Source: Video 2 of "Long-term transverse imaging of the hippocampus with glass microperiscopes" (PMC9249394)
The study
The authors implant a small glass microperiscope (a square glass base plus a right-angle prism with a reflective hypotenuse) into the mouse hippocampus, so that a two-photon microscope can view the transverse plane of the hippocampus, with its subfields CA1, CA3 and DG, in awake, head-fixed mice.

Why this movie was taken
It is an example of functional imaging in subfield CA1. The mouse is an Slc17a7-GCaMP6s transgenic, which expresses the calcium sensor GCaMP6s in excitatory neurons (shown in grey, brighter when calcium rises). It is a single panel with no labels, clock or scale bar. The methods give 920 nm excitation, a 16x/0.8 NA objective, fields of 829 or 415 µm across, and collection at 20 Hz stored at 10 Hz after averaging pairs of scans; the field size, playback speed and any further averaging for this file are not stated. What the mouse was doing during this clip is also not stated.

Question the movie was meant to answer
What does the GCaMP6s signal in CA1 look like over time when imaged through the microperiscope, and where in the field does it change, if at all?

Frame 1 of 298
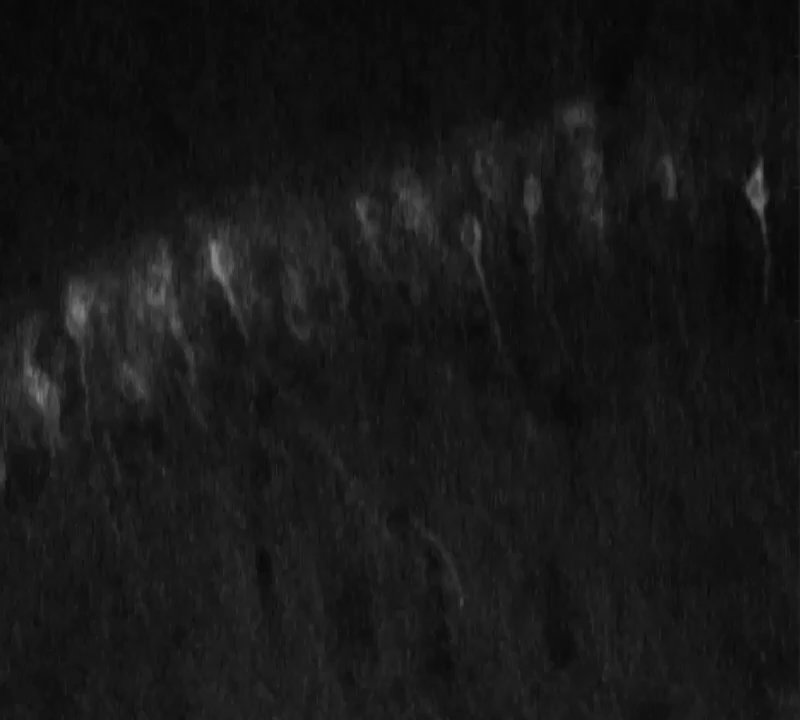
CA1 pyramidal neurons are cut here along their long axis: their somata pack into a curved stratum pyramidale, and several send a single apical dendrite down into stratum radiatum, which identifies the darker side above as stratum oriens, where basal dendrites lie. From other work, Schaffer collateral input from CA3 reaches the radiatum dendrites, entorhinal input reaches the distal tufts, and local interneurons, which this line should not label, hold firing sparse. When a cell fires, especially in bursts, calcium enters through voltage-gated channels and GCaMP6s brightens, then fades over about a second or more, so the sensor smooths spikes into slow transients. The transverse view lets soma and proximal dendrite be followed together, and the experiment asks which cells change, and when.

At this moment the layer looks mostly quiet. Many somata are dim, some with darker centres, as expected for a sensor kept largely out of the nucleus. A few cells, including one in the middle of the close-up and an isolated one at the far end of the layer, are brighter along with their proximal apical dendrites. They may hold raised calcium, or simply express more sensor or lie better in focus; one frame cannot tell. Radiatum shows only a faint, diffuse neuropil signal, and its elongated dark gaps are probably blood vessels.

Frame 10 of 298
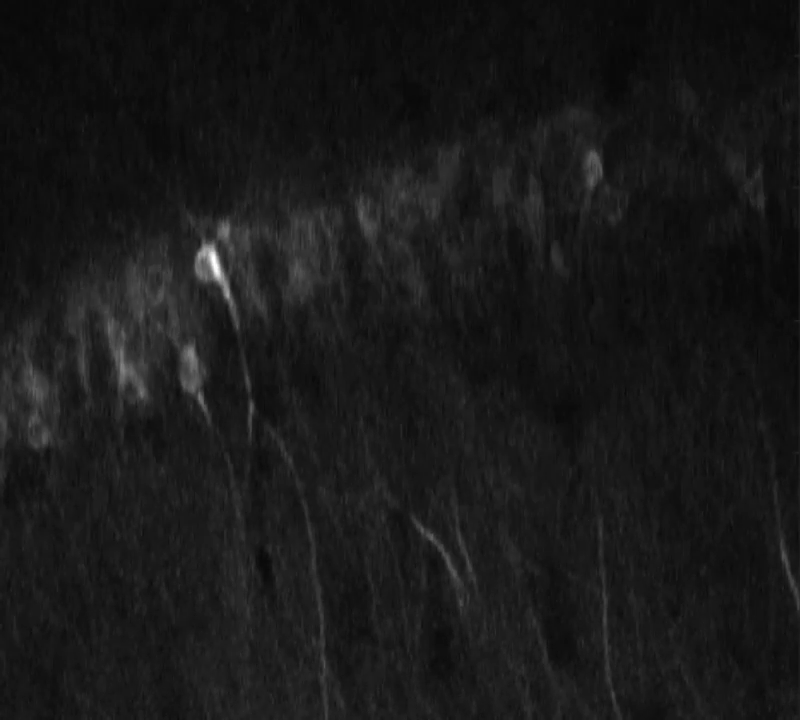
Different pyramidal cells now carry the signal, as expected if sparse firing is passing between cells. One neuron mid-layer brightens first and keeps rising. Its GCaMP6s signal fills the soma and apical trunk, and a process from near the trunk's fork runs deep into radiatum, probably its branch. Soma, trunk and branch begin to rise within a frame or two of each other. This would fit backpropagating spikes opening dendritic calcium channels, although such spikes travel too fast for their direction to be resolved here. Other dendrites in radiatum brighten early without a visible parent soma, so their cell bodies probably lie outside this optical section. Later, an oval soma on the radiatum side of the layer appears with its own dendrite.

Meanwhile the isolated far cell, a mid-layer cell with its dendrite, and several neighbours fade, so fixed differences in expression cannot explain their earlier brightness. The timing is staggered and the dark vessel gaps keep their place, size and shape, which favours cell-by-cell calcium changes over a change in the tissue plane. Where an outline seems to change, a bright cell is probably fading to reveal a neighbour that overlaps it.

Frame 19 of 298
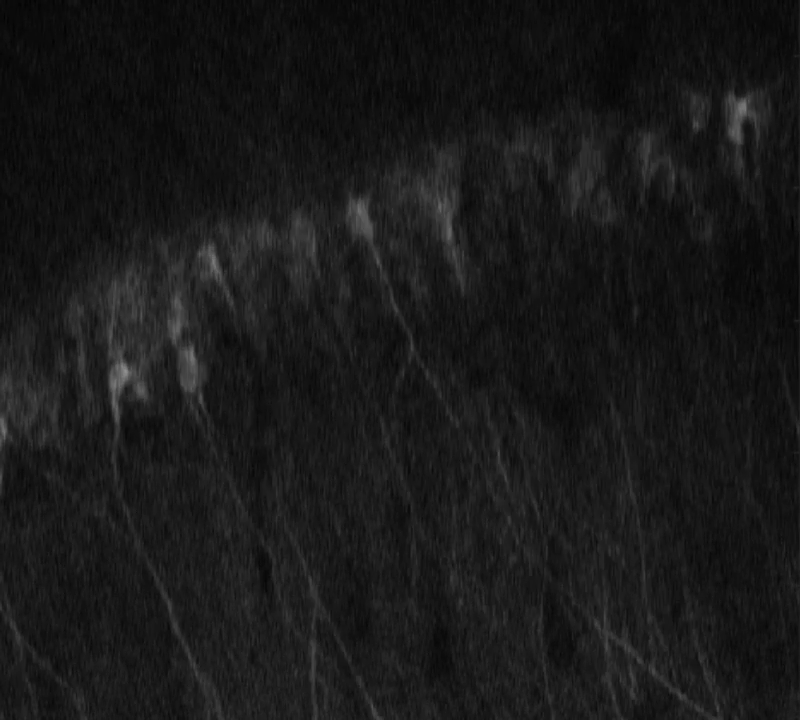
Activity hands over again, in two phases. First, the brightest mid-layer neuron decays gradually, as expected if spiking has stopped and calcium is being pumped out. The deep process attributed to it falls to half a few frames before the soma and trunk, as thin dendrites clear calcium faster, and the parentless radiatum dendrites fade too. Meanwhile the oval cell stays bright before dimming, a pyramidal cell beside it fills a long apical dendrite, and a cell at the far end of the layer brightens.

Then, over the last two frames, a mid-layer neuron with a forked apical dendrite, its neighbour and many radiatum dendrites brighten almost together. Cells that start within a frame or two of one another, spread across the layer, suggest a shared excitatory drive, perhaps a sharp-wave event, but without electrical recording that cause is a guess. The vessel gaps in radiatum keep their size and shape as this happens, so the new dendrites are more likely filling with calcium than coming into focus.

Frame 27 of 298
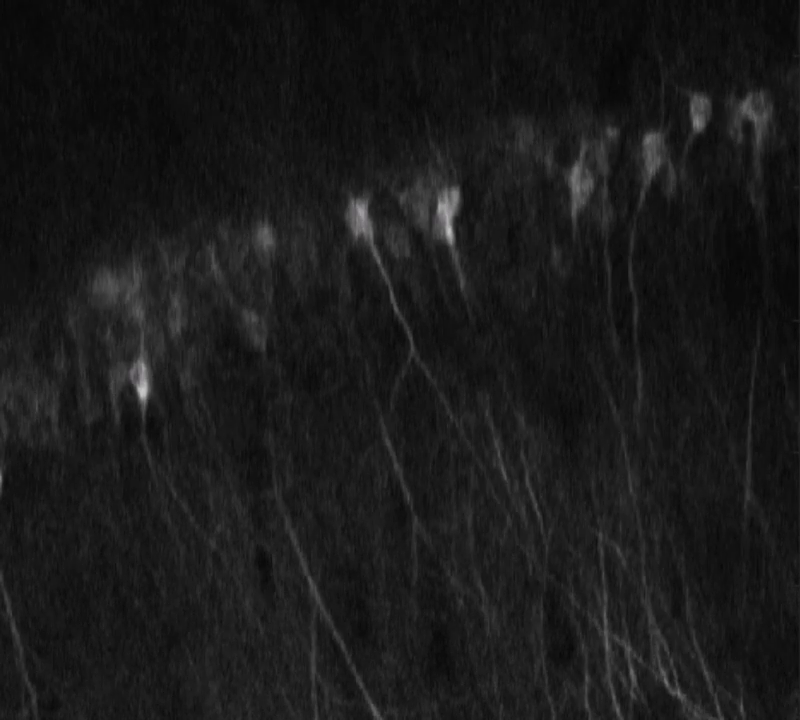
The near-synchronous activity that began at frame 19 spreads and peaks: the forked-dendrite neuron, its neighbour, several somata toward the far end and a dense set of radiatum dendrites all brighten, the widest dendritic signal so far. The radiatum dendrites reach half of their rise within only a few frames of each other, so a shared excitatory drive onto many CA1 cells is the simplest reading. A sharp-wave event or a bout of behaviour could supply it, but neither was recorded.

At the same time other cells go their own way. The oval neuron and the pyramidal cell beside it fade with their apical dendrites as their calcium falls. A spindle-shaped neuron next to them steadily brightens, showing a thin process at each pole. Because GCaMP6s is dim at rest, a silent cell can nearly vanish while an active neighbour takes its place in view. That makes one set of somata seem exchanged for another.

A change of focal depth would alter the dark vessel gaps too, and they keep their size and contrast while the cells change. The forked neuron's soma and trunk rise together along a fixed outline and level off by the end of the interval, as expected after a burst.

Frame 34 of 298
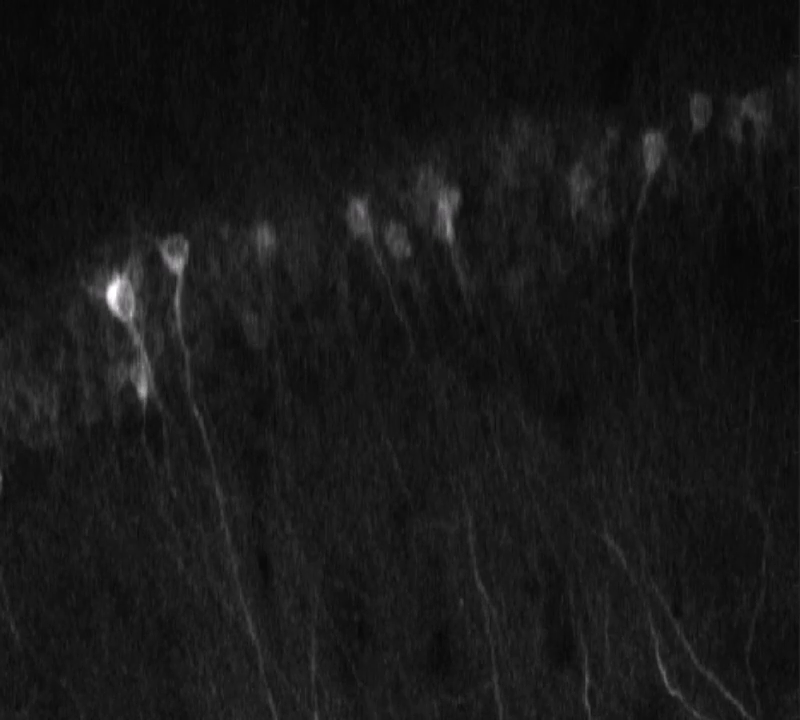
Two pyramidal neurons beside the spindle cell now carry the strongest new signal, while much of the layer dims after the shared event. In one, a faint soma and trunk brighten in place and a long apical dendrite fills deep into radiatum. Its soma, trunk and deep dendrite all start within a frame of each other. The other emerges from a diffuse glow as a bright cytoplasmic rim around a dark nucleus, with a trunk running past the spindle cell. Both are still climbing at the end of this interval, as expected if spikes keep arriving faster than GCaMP6s can decay. The spindle cell passes its peak and dims while keeping its place.

The forked-dendrite neuron and its neighbour dim but keep their outlines, and the fork disappears before the soma. Most radiatum dendrites fade and a few persist, as expected if they belong to cells with different firing histories. The vessel gaps do not change, so calcium explains this interval better than a moving focal plane. The glow that sharpens into a soma is probably resting cytoplasm being outshone as calcium rises.

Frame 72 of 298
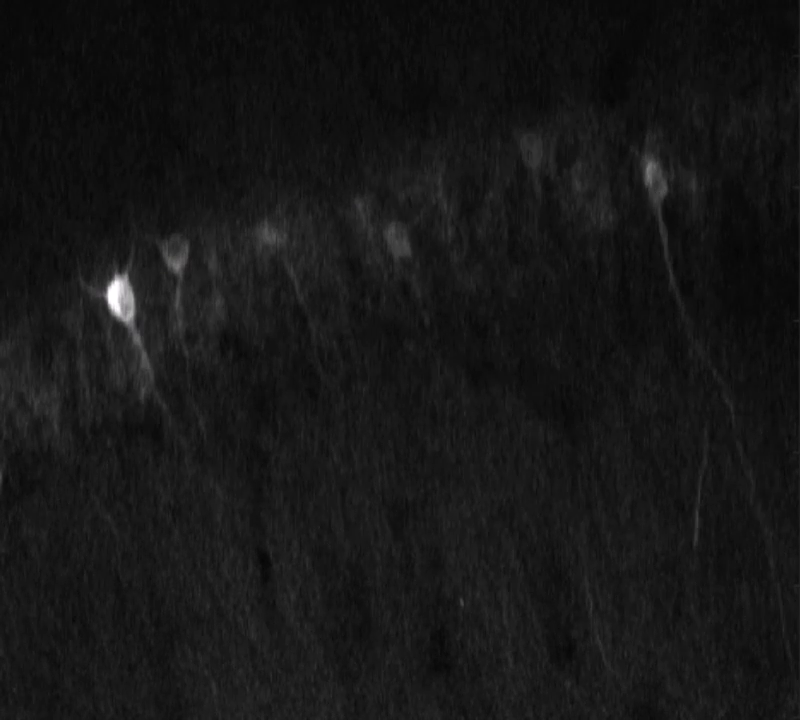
Two neighbouring cells hold sustained calcium for this whole interval, while others along the layer fire more briefly. The rim-shaped neuron climbs and then stays very bright, with basal dendrites reaching into oriens, which would fit repeated spiking that outpaces GCaMP6s decay. Its brightest part is clipped by the display, so the plateau may hide further changes and make its nucleus look filled. In its neighbour, the deep apical dendrite falls to half by about frame 47, the soma only near frame 70. That order is expected, because GCaMP6s transients are slower in somata than in dendrites (shown in cortical pyramidal cells, PMC6974354).

At the far end, one soma and its apical dendrite fade while an overlapping neighbour brightens with a trunk that runs another way into radiatum. For several frames both outlines are visible at once, so the double shape is two cells on separate time courses. A branched dendrite at the near end appears and goes, and a deep radiatum segment lights up without a visible soma, so its parent probably lies outside the section.

The vessel gaps keep their shape, and a tiny bright point in radiatum stays in place, so the imaged depth is probably nearly constant.

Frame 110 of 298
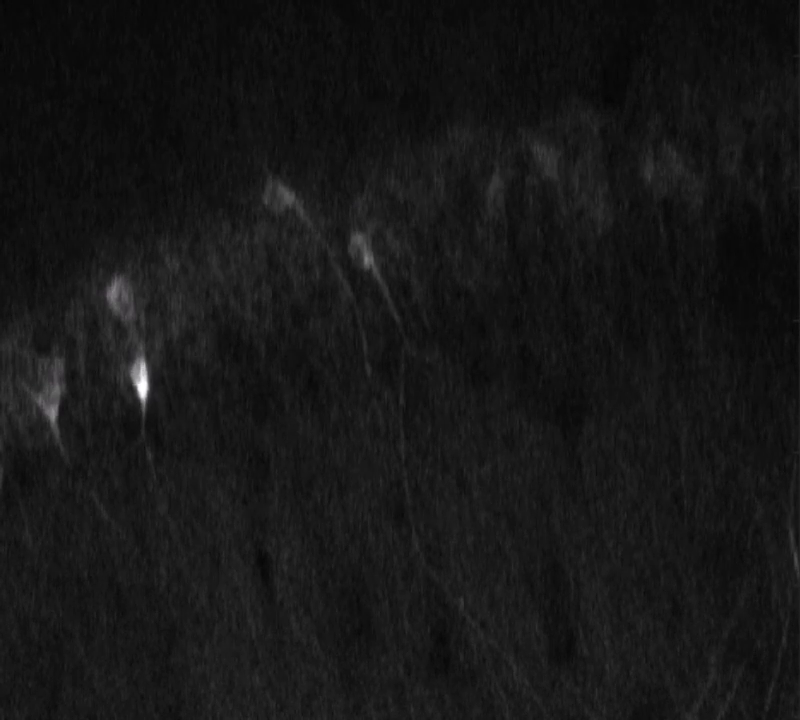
Pyramidal cells are firing in turn here, probably in bursts. First the rim-shaped neuron holds while somata at the near end of the layer emerge from a faint glow, fill long apical dendrites deep into radiatum, then fade over several frames. Cells and dendrites at the far end brighten at about the same time; a shared excitatory drive is possible, but a guess.

Next, the spindle-shaped cell from frame 27 fires again with the same outline, rising from a dim patch to the brightest soma in about nine frames, its apical dendrite forking below. Soma and dendrite start together. The dendrite is back to half by about frame 108, while the soma stays bright longer, as expected from faster clearance in a thin process. Finally, two mid-layer neurons light up with their apical trunks.

Throughout, the rim-shaped neuron dims gradually without changing place or outline, and a tiny point in radiatum persists, as a stable plane predicts. GCaMP6s is dim at rest, so silent cells can vanish from view and reappear when they fire.

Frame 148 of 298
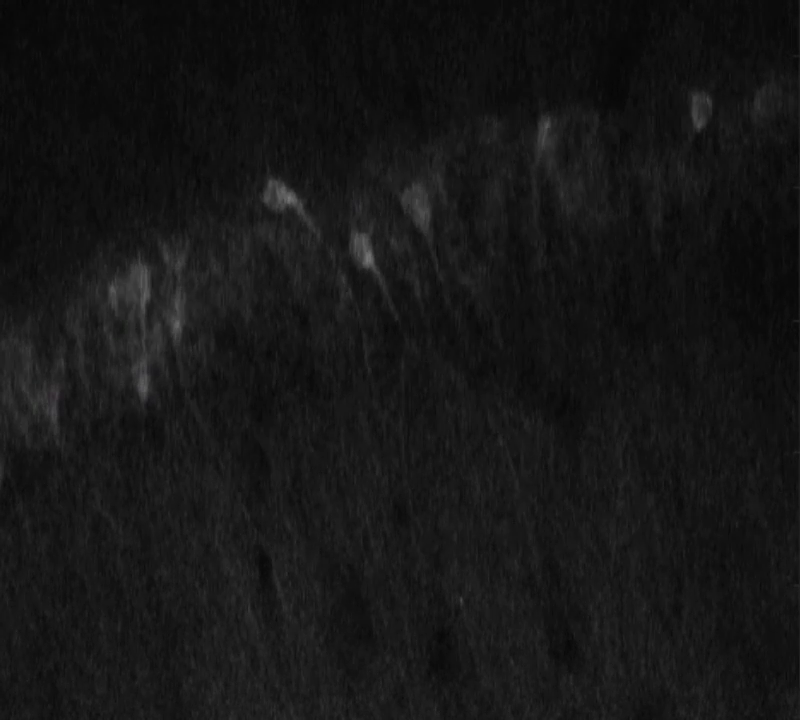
Some pyramidal cells are active a second time here. The two mid-layer neurons dim, the upper one by about two-thirds and the lower only partly, then both return with the same outlines and dendrite paths. A small soma at the far end of the layer also brightens, fades and comes back. This suggests repeated bursts in the same cells, since the vessel gaps do not change between the two episodes.

The spindle cell fades from its peak, quickly then slowly, without changing place, as expected if spiking stops and calcium is pumped out. While it fades, a soma brightens at the site of the rim-shaped neuron, beside a trunk running toward the spindle cell. Its outline matches the earlier neuron poorly, so it is probably, at least in part, an overlapping neighbour. A slender neighbour then fills a long apical dendrite deep into radiatum that bends past a vessel gap, and a third mid-layer neuron appears with its trunk.

Several of these cells peak close together, around frames 136 to 145, so shared input is possible. By the end their dendrites have largely faded while the somata remain, which fits faster calcium clearance in thin processes.

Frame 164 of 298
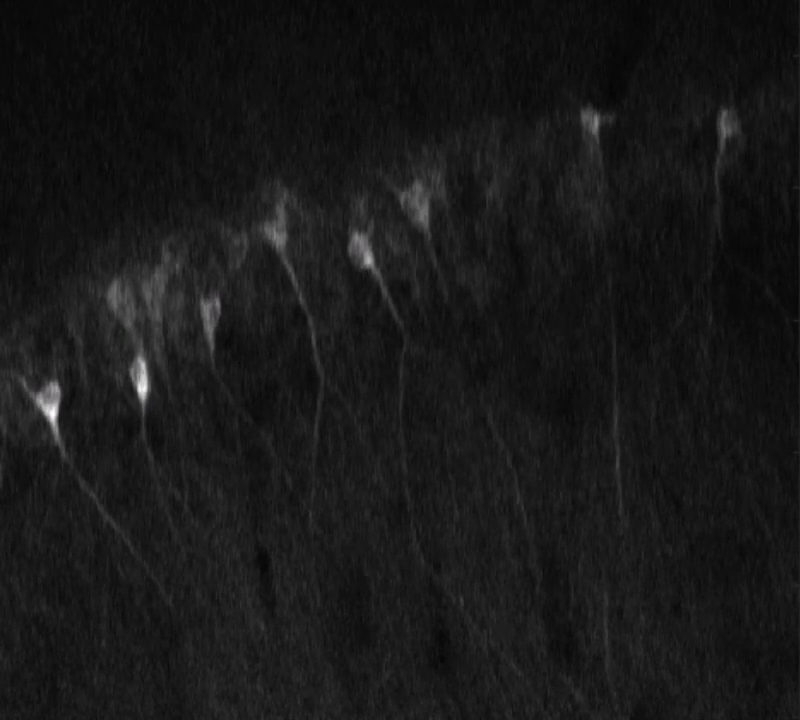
Pyramidal cells along the whole layer become active in an overlapping wave after a brief lull, which suggests shared excitatory drive, though each follows its own time course. A near-end neuron with a forked apical dendrite brightens first, peaks, then fades, its dendrite well before its soma. The triangular cell at the near end rises over several frames and then holds, filling a long dendrite into radiatum. Between them, the spindle cell fires again in its old outline and is still rising at the end. Neighbours rising and falling in place at different rates fit separate bursts, with GCaMP6s adding up spikes over time.

At the far end, one soma dims as its neighbour brightens with a branching dendrite, whose branches then fade first, and a small soma at the oriens border lights up with a long straight dendrite. Of the two mid-layer neurons, the lower dims and returns with the same outline, supporting repeated firing. The upper keeps fading while a neighbour slightly deeper in the layer brightens with a different trunk. These are two cells with opposite changes rather than one soma being exchanged, because the vessel gaps around them do not change.

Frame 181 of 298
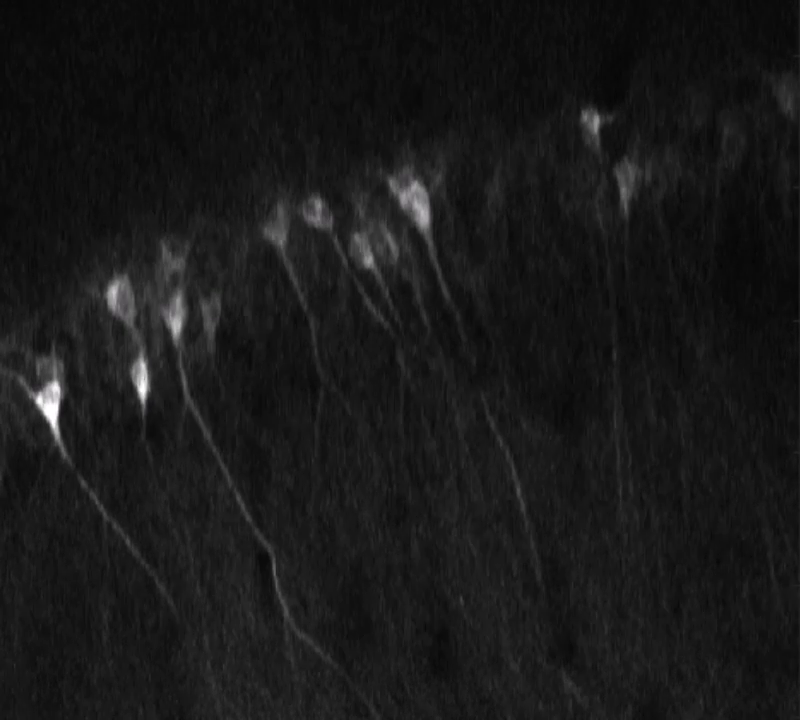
A new set of pyramidal cells joins in while earlier ones decay, and several start close together, which again hints at shared input. A mid-layer soma with a bright rim around a dark nucleus emerges with its apical dendrite, as does a far-end neuron with a thin trunk. The slender neuron whose dendrite bends past a vessel gap fires again along the same path, its soma and dendrite rising together, and the strongly rimmed neuron that dominated frame 72 also brightens again in its old outline. Return of the same soma and dendrite shape after a silent period is what recurring bursts predict.

The large mid-layer neuron, the third cell seen at frame 148, rises in two steps, while a radiatum segment in line with its trunk, possibly its continuation, peaks and fades. The newly emerged rim cell's apparent distal dendrite also fades before its soma, as does the spindle cell's dendrite. The triangular cell keeps brightening as the spindle cell starts to dim.

The lower of the two mid-layer neurons fades in place, then partly recovers, while the upper stays faint. The vessel gap beside the bending dendrite stays put, so cell-by-cell calcium remains the simplest reading.

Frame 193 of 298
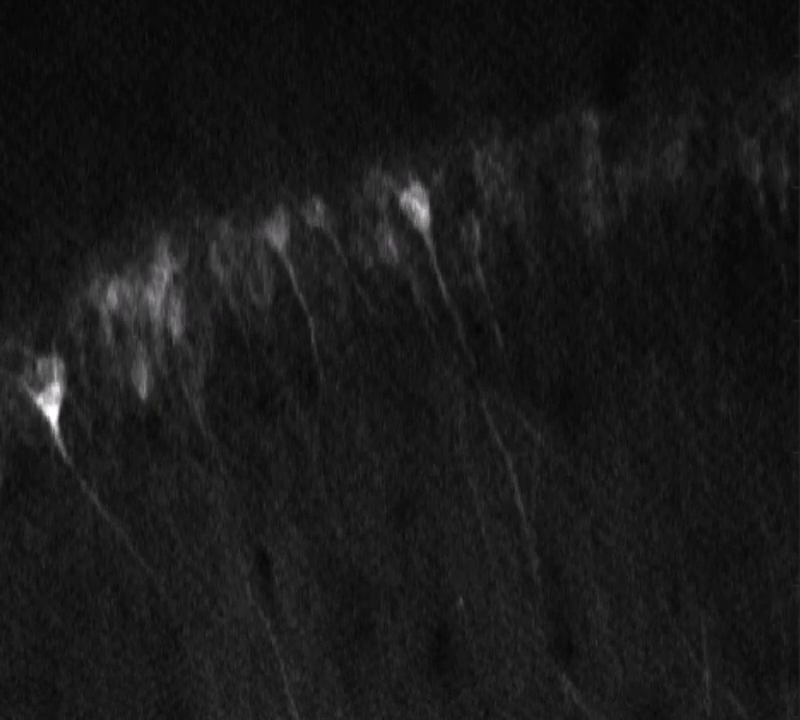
Most of the pyramidal cells that were active are dimming as bursts end and calcium is cleared, while a few neighbours start up. The mid-layer neuron with the forked apical dendrite brightens again in place, peaks near frame 188, then decays, with the fork lost before the trunk. The large mid-layer neuron peaks at about the same time, and the radiatum segment below it strengthens again with it. By the end the segment lines up with the trunk more continuously, supporting it as that cell's dendrite.

Nearer the near end, the deep part of the dendrite bending past the vessel gap fades a few frames before its soma, as clearance would predict. A different dendrite then appears on a straighter course beside the same gap, which keeps its shape. The spindle cell dims in its old place. On its oriens side several overlapping somata brighten together, and faint rimmed somata emerge next to the forked neuron. These crowded outlines are probably neighbouring cells becoming active at once, because the fixed gaps give no sign of a change in depth. The triangular cell's soma remains bright as its dendrite weakens.

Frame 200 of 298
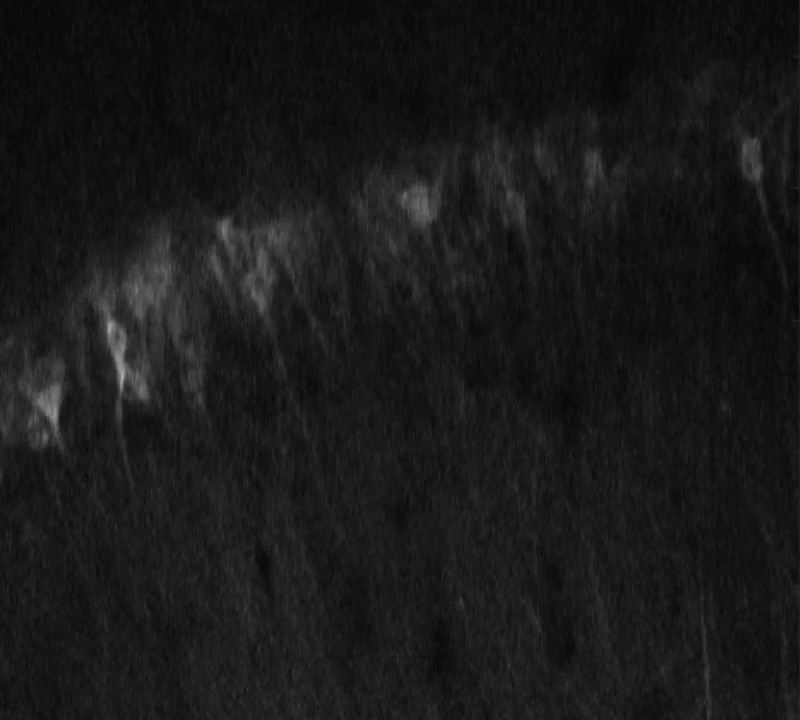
Calcium falls in the cells that led the previous interval while a different, dimmer group of pyramidal cells becomes active. The triangular neuron dims steadily, its dendrite falling to half a couple of frames before its soma. The large mid-layer neuron loses the deep radiatum segment first, then its trunk, and its soma last. Clearance that is faster in thin processes predicts this order.

As these bright cells fade, small rimmed outlines become visible beside the triangular cell, and a cluster of rimmed somata replaces the view of the mid-layer neuron with the forked dendrite. They are probably neighbours with modest calcium that had been outshone. Their brightening at about the same time could mean shared input. The vessel gaps and the tiny radiatum point do not change, so a shift of the section is not needed to explain the exchange.

A slender neuron near the spindle cell's site progressively brightens, showing a cytoplasmic rim and an apical trunk that becomes visible farther into radiatum. A far-end neuron rises with its trunk, soma and trunk together, as a burst would produce. One distal dendrite segment persists without a visible soma.

